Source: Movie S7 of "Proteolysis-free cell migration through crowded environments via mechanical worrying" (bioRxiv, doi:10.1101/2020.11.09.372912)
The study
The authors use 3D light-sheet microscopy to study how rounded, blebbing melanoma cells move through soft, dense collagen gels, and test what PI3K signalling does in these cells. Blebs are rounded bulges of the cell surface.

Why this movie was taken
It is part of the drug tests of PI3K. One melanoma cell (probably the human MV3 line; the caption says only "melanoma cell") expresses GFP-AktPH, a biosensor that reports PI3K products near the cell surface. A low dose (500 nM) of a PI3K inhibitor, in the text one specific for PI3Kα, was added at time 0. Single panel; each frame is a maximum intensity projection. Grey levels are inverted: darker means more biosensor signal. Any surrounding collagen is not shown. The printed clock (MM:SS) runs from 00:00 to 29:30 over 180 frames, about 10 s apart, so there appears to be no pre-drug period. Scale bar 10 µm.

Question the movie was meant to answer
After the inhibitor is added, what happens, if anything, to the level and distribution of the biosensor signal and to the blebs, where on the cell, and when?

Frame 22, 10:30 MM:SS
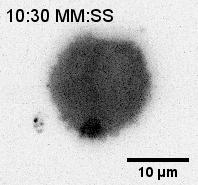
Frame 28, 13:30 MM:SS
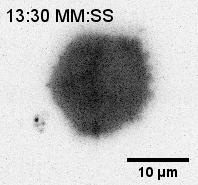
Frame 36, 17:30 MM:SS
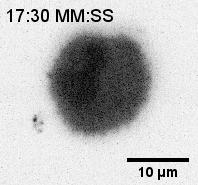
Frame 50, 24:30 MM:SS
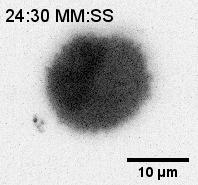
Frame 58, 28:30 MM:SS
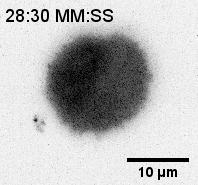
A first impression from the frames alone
A dense compartment emerges as the membrane pool empties, possibly the nucleus filling with released probe. The side that was palest at 00:00 becomes the densest: a faint band is visible by about 10:30-12:30 and by 17:30 a sharply bordered region. My notes called this thick cytoplasm beside a pale nucleus, but in a maximum projection thickness alone adds little, and even a thin cytoplasmic layer over a nucleus should show near-cytosolic density. A region of truly higher probe concentration fits better. GFP-AktPH is small enough to enter nuclei slowly, and organelles exclude probe from much of the cytoplasm, so a nucleus filling over minutes after membrane release could look like this. The bean-like outline and the two lobes around 62:30 would suit an indented nucleus. Depth-dependent illumination, or lipid on an upper or lower face, remain alternatives.

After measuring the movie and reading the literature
Freed PI3K sensor may be filling the nucleus
In one drug-treated melanoma cell, as a PI3K sensor leaves the cell surface, a bean-shaped part of the cell interior slowly becomes the brightest part and later turns while the cell outline stays still; this may be freed sensor entering the nucleus, but no nuclear dye was used and one measurement near the cell edge does not fit neatly.

What cannot be said comes first. There is one inhibited cell, no nuclear dye, no z-stack and no vehicle control. Whether the dense region is the nucleus, and whether the drug causes the change, is untested. One test that the nuclear reading needs, a cytoplasmic rim that stays behind while the inside fills, came out partly against it.

What is seen, in 1 of 1 cell: the saturated sensor patch on the lower flank shrinks with a midpoint of 7.7 min and is gone by 12 min. Elsewhere a region holds at 165-170 grey levels for six minutes, then climbs to 223 by 20 min, midpoint 10.9 min, with nearly half of the rise after the patch has gone; the opposite side changes little in that interval. Background and stage-jump checks argue against rescaling. Later the interior pattern turns 44 degrees while the outline turns two or less, although outline similarity is weak in the last window (r 0.58). The region is therefore very probably internal.

The nucleus is the best single reading, at about 0.55. The body is about 11.5 by 7 µm and nearly convex. A projection model of an enriched nucleus reproduces the contrast, late noise and shape; eight models with a pale spherical nucleus give too little contrast (1.06-1.12 against 1.18-1.30) and the wrong shape. In Movie 3 an undrugged cell has a brighter inner body in a single slice, so such a body may be normal; Movie 6 shows none, making 1 of 2.

Against it: on the dark side the rim at 1.0-1.4 µm rises by 31% while the interior rises by about 45%, and density excess reaches almost to the edge. Noise before 60 min is clipped and equal between regions, and the edge control for that test failed. The published 1.6 µm section has a paler oval before drug, so some of the emergence is unmasking. Organelle-poor cytoplasm remains at about 0.28 and a pale nucleus at about 0.12.

The source reports falling surface sensor and smaller blebs; Figs 3M, 4E and S9b plot those only. S9a contains the darker interior without comment. Delayed nuclear rise after release from a tether is an established measurement (PMC8313864), and some PIP3 sensors are nuclear (PMC12293965). What remains is probably one ordinary case of probe redistribution, useful as a caution: after about 12 min, dark in this movie need not mean high PI3K, as the caption says. A nuclear dye with a binding-dead probe would decide.

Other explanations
(1) Organelle-poor cytoplasm beside an organelle-rich pale zone, or slow change of cell geometry: about 0.28 (raised). For: dark-side excess reaches close to the cell edge; inner rotation permits it. Against: compact near-convex shape; a lag of minutes is longer than cytosolic mixing should take (inference).
(2) Pale half is the nucleus, dark half thick cytoplasm: about 0.12 (lowered). For: paler oval in S9a at 0 and 15 min, darker flank to its right; the reader's dismissal is wrong in principle, as a 1-2 µm cover can lower a noisy projection by 15-22% against full depth; rim and core on the dark side rise nearly together. Against: in the 3D model, eight pale-nucleus variants gave ratio only 1.06-1.12, noise ratio 0.90-1.05 and dark solidity 0.53-0.69, unlike the data; the pale side stays flat after 12 min while the dark side rises. Only spherical nuclei were modelled.
(3) Probe bound to upper or lower membrane: about 0.03. Against: smooth texture (SD about 4; early membrane 8-12), independent rotation, darker interior in a 1.6 µm section.
(4) Shading, display scaling, bleaching, stage jump: about 0.02. Against: rotates in the image frame, constant background, ratio unchanged at the jump.

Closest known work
Nearest: PMC8313864 (opened by passages): a Venus-tagged peptide, YAP1 and TAZ released by light from mitochondria; nuclear fluorescence changes more slowly than cytoplasmic and the lag is used to measure nuclear entry. Same: release from a tether followed by a delayed nuclear rise. Different: nuclear segmentation is available there; tether, probe, cell and timescale differ. Left as new here: at most one case with GFP-AktPH leaving the plasma membrane under a PI3K inhibitor, without proof of the nucleus.
PMC12293965 (opened by passages): GRP1-PH PIP3 sensors in cytosol and nucleus, strongly nuclear in some forms; a different PH domain; no drug filling in passages read.
PMC9437005 (opened by passages): cites a 40-60 kDa soft limit and nuclear accumulation of a GFP dimer of about 50 kDa in permeabilized cells; feasibility only.
PMC11812570 (opened by passages): PH-Akt1 biosensor; no nuclear redistribution found in passages. PMC7732746 (opened by passages): nucleoplasm less mass-dense than cytoplasm; indirect.
PMC4625717 (not opened; abstract): fluorescent Vpr freed from HIV cores enters nuclei. PMC13364714 (not opened; abstract): PI3K in leader blebs.

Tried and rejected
Unregistered masks: core contaminated by patch, left rim palest through drift; replaced by a check. Whole-cell Otsu split edge from interior. Noise test: only late windows informative; clipped windows gave 0.98-1.00, skew did not discriminate, edge control failed; moderate evidence at best. Rim test: rim and core rise nearly together, partly against the nucleus. One-dimensional cover simulation seemed to save the pale-nucleus rival; full 3D model did not, but used idealised shapes and noise. Fixed core mask does not follow the rotation, so late values from it are approximate. Movie 6: too dim, 200 µM inhibitor, photoactivation. Movie 5 frames: surfaces only. S9a viewed, not measured. Movie 3 zones chosen by eye, one slice, 10 frames. Searches for PH-Akt nuclear filling under PI3K inhibitors found no direct report; limited open-access search.

